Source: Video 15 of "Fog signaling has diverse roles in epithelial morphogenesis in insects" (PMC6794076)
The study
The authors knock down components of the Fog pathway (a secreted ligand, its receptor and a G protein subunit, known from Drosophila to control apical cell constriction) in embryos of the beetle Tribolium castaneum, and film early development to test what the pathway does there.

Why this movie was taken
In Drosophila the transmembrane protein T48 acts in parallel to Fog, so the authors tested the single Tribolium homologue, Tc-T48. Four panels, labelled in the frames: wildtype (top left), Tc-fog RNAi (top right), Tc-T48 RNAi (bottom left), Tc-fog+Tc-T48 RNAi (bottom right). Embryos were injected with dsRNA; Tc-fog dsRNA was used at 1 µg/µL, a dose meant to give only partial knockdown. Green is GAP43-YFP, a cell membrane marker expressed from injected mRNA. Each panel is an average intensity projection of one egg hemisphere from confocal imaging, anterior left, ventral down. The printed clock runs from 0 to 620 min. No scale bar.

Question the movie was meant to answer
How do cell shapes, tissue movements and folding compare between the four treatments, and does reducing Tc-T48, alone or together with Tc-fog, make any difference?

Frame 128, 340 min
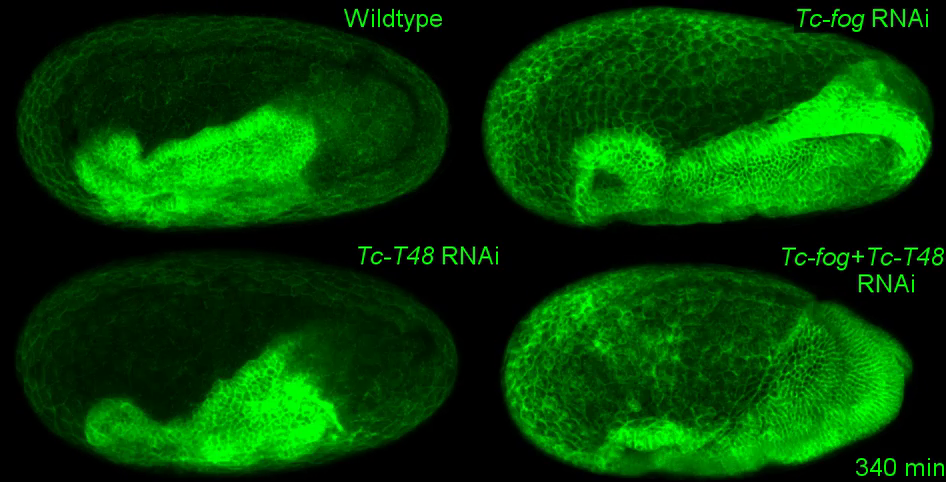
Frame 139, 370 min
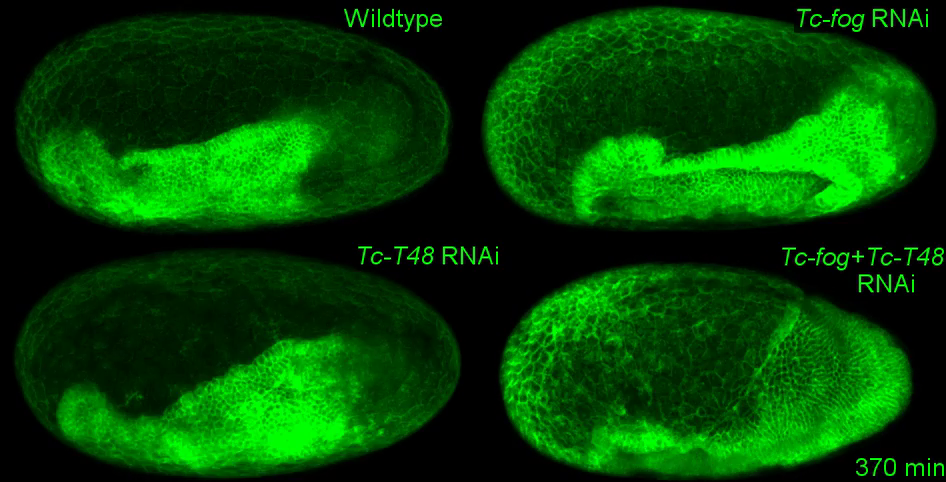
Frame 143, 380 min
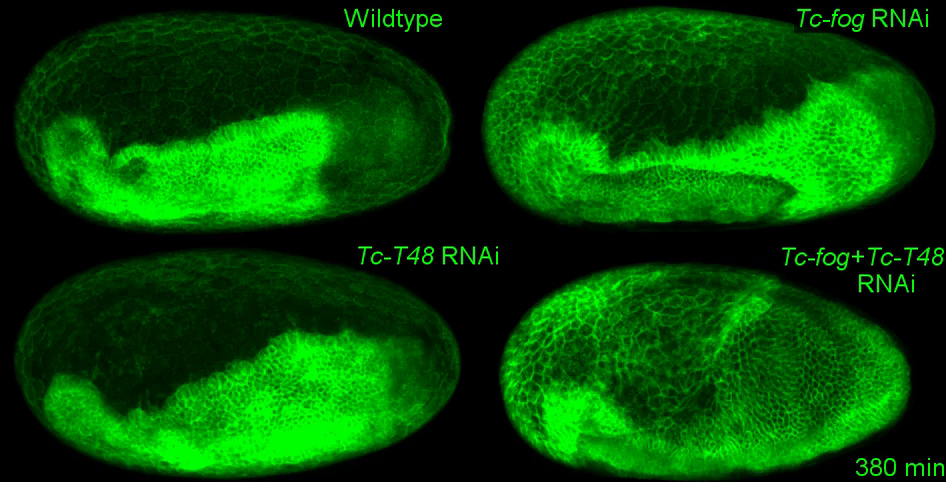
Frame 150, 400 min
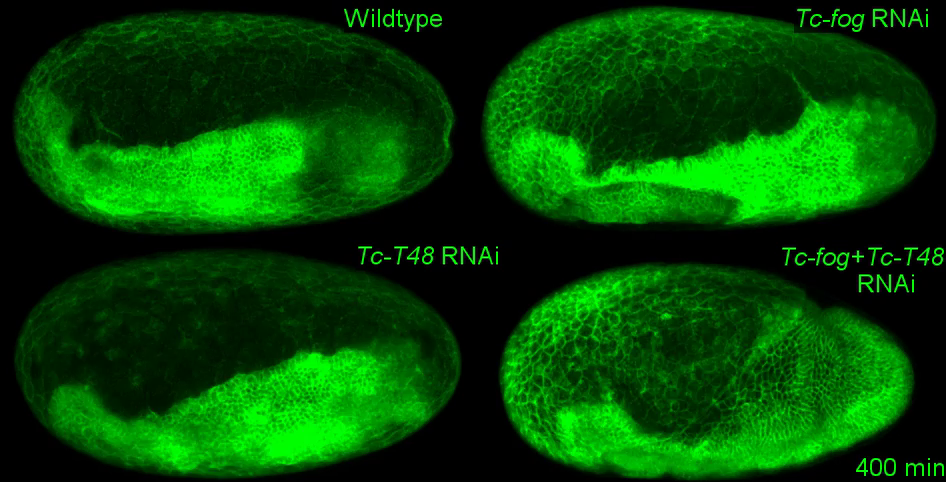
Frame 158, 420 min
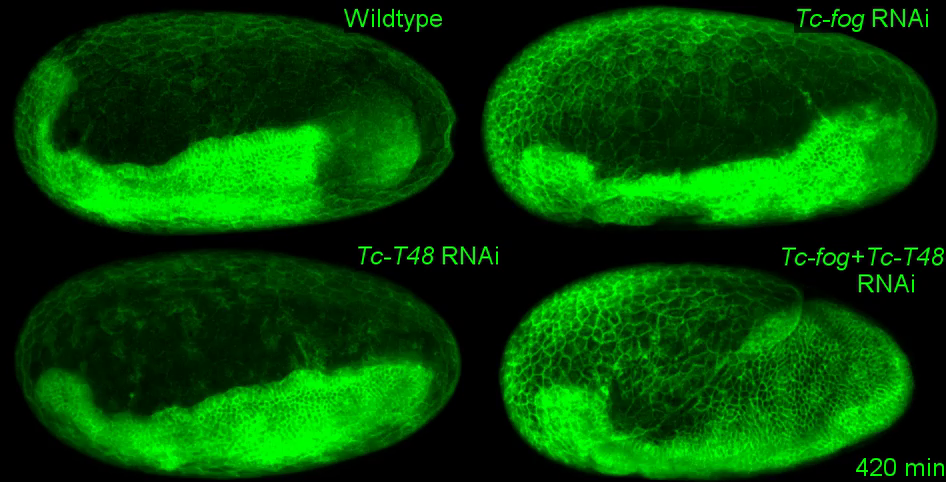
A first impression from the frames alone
Germband elongation is much less delayed than enclosure after partial Fog loss, so the lag shrinks instead of being carried forward. Seen: the Tc-fog RNAi hood is 80-90 min late and its window closes well over 100 min late (about 480-490 versus 350 min). Yet its head climbs the anterior pole at about 430-440 min while the window is still open, only about 20-40 min after wildtype and similar to Tc-T48 RNAi, and its tail is upright by about 570-580 min with the others. The division-like spread of small cells near 120 min was also on time. Inference: the embryo is not simply running late. Cell cycle and axis elongation seem to keep their own schedules while folding and enclosure slip, so elongation does not wait for the serosal window to close.

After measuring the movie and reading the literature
Beetle embryos elongate despite late membrane closure
In one beetle embryo with reduced Fog, the covering membrane closed about two hours late but the head reached the egg tip only about 50 minutes late; this embryo had never shortened fully, and two near-normal embryos in the same film differ from each other by as much.

While the beetle germband forms, it condenses, a posterior fold sweeps over it, and the serosa closes beneath it at a window. The germband then elongates and pushes head and tail up the egg poles. The first reader noted that with partial Fog loss the fold and closure are very late but the ends arrive nearly on time.

The tests this needs, namely segment number, elongation rate and a second weak knockdown, cannot be run on these movies. What can be said rests on one weak Tc-fog embryo.

Its timings mostly hold. The hood appears 80-100 min late. The window shuts at about 480 min against 350-360 in wildtype. The head climbs the anterior pole at 440 min with the window still open, about 50 min after wildtype rather than 20-40. Cell size falls at about the usual time, so division is not 90 min late. This embryo is not simply running late.

The interpretation needs cutting back. That elongation need not wait for closure is supported: the one double RNAi embryo, which never makes a posterior fold, also raises its head at 440 min, though it partly falls back. That the lag 'shrinks' is weak. First, wildtype condenses to about half an egg length, its tail moving in to 0.67 before returning; the Tc-fog tail stays near the posterior pole and its germband stays longer, so it has less distance to regain. Second, Tc-T48 RNAi, scored as normal by the authors, lifts its head 50-70 min after wildtype though its window is out of sight earlier, and its tail returns about 160 min sooner. Third, the Tc-fog head moved forward, sank and then rose in one 10-min jump, which need not be convergent extension.

It does not repeat. The Tc-fog embryo of Videos 13 and 14 is the same individual. In both stronger knockdowns opened, the head is late or stalls.

The source paper holds the core idea. Fixed Tc-fog embryos have as many gooseberry stripes as same-age controls while mesoderm internalization lags, Tc-cta embryos elongate and segment without a normal window, and Tc-fog loss does not significantly delay division 13. I found no timing of these steps in the weak knockdown in the passages read. Other papers were judged by abstract only.

Verdict: a single-embryo timing difference, of a kind the paper already shows with a better clock, and probably exaggerated by incomplete condensation.

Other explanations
(a) Embryo-to-embryo variation or staging offset is enough to give the size of the head result, about 50% (not exclusive of the main explanation). For: Tc-T48, reported normal, loses its window from view by about 300 min yet lifts its head 50-70 min after wildtype; closure-to-head interval is about +40 min in wildtype, up to about +140 in Tc-T48, and -40 in Tc-fog; tail return differs by about 160 min between the two. Against: the negative sign in Tc-fog.
(b) Head raised passively by a body shift, roll or yolk contraction, about 30%. For: the climb is one jump from 430 to 440 min after an earlier retreat, and the double's head rises and partly falls back. Against: in Tc-fog the head stays raised from 440 to at least 490. A stage-wide shock is not supported: mean correlation between panels at zero lag 0.00 (speed), 0.06 (anterior), 0.18 (posterior). Rolling within one egg was not tested.
(c) A simple general delay, about 10%. Against: division is not late by the same amount and closure lags more than head climbing.
(d) True acceleration of convergent extension, about 5%. No cell-level evidence.

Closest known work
PMC6794076 (source; the only paper opened): same separation of segment clock from morphogenesis (Fig 5) and elongation without normal enclosure (Fig 2). It differs in using fixed knockdown embryos and mesoderm rather than window closure. What is left as new is only the live timing of hood, closure and head in one weak-knockdown embryo. Found by search but not opened (abstract only): PMC7645651, regional tissue fluidity required for serosal epiboly in Tribolium; PMC11274815, graded Tc-zen1 RNAi and serosal morphogenesis, a likely place for a similar timing comparison; PMC6047830, germband formation by cell tracking; PMC5633189, proliferation and axial elongation.

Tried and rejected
Synchronous jumps across the four panels (shock or temperature): optical flow cross-correlation near zero, not supported. Videos 13 and 14 as repeats: same embryo, rejected. The wildtype in Video 13 is a second control, but its head is partly obscured and no clock is shown, so it was not scored. Automatic germband mask as sole clock: fails in Tc-fog and the double because anterior serosa stays bright, so head times rest on visual scoring, unblinded, by one reader. Kymograph along the egg rim: gives the order of events, not exact times. Brightness as a clock: mean is held constant in Tc-fog and resets in steps in wildtype and Tc-T48.

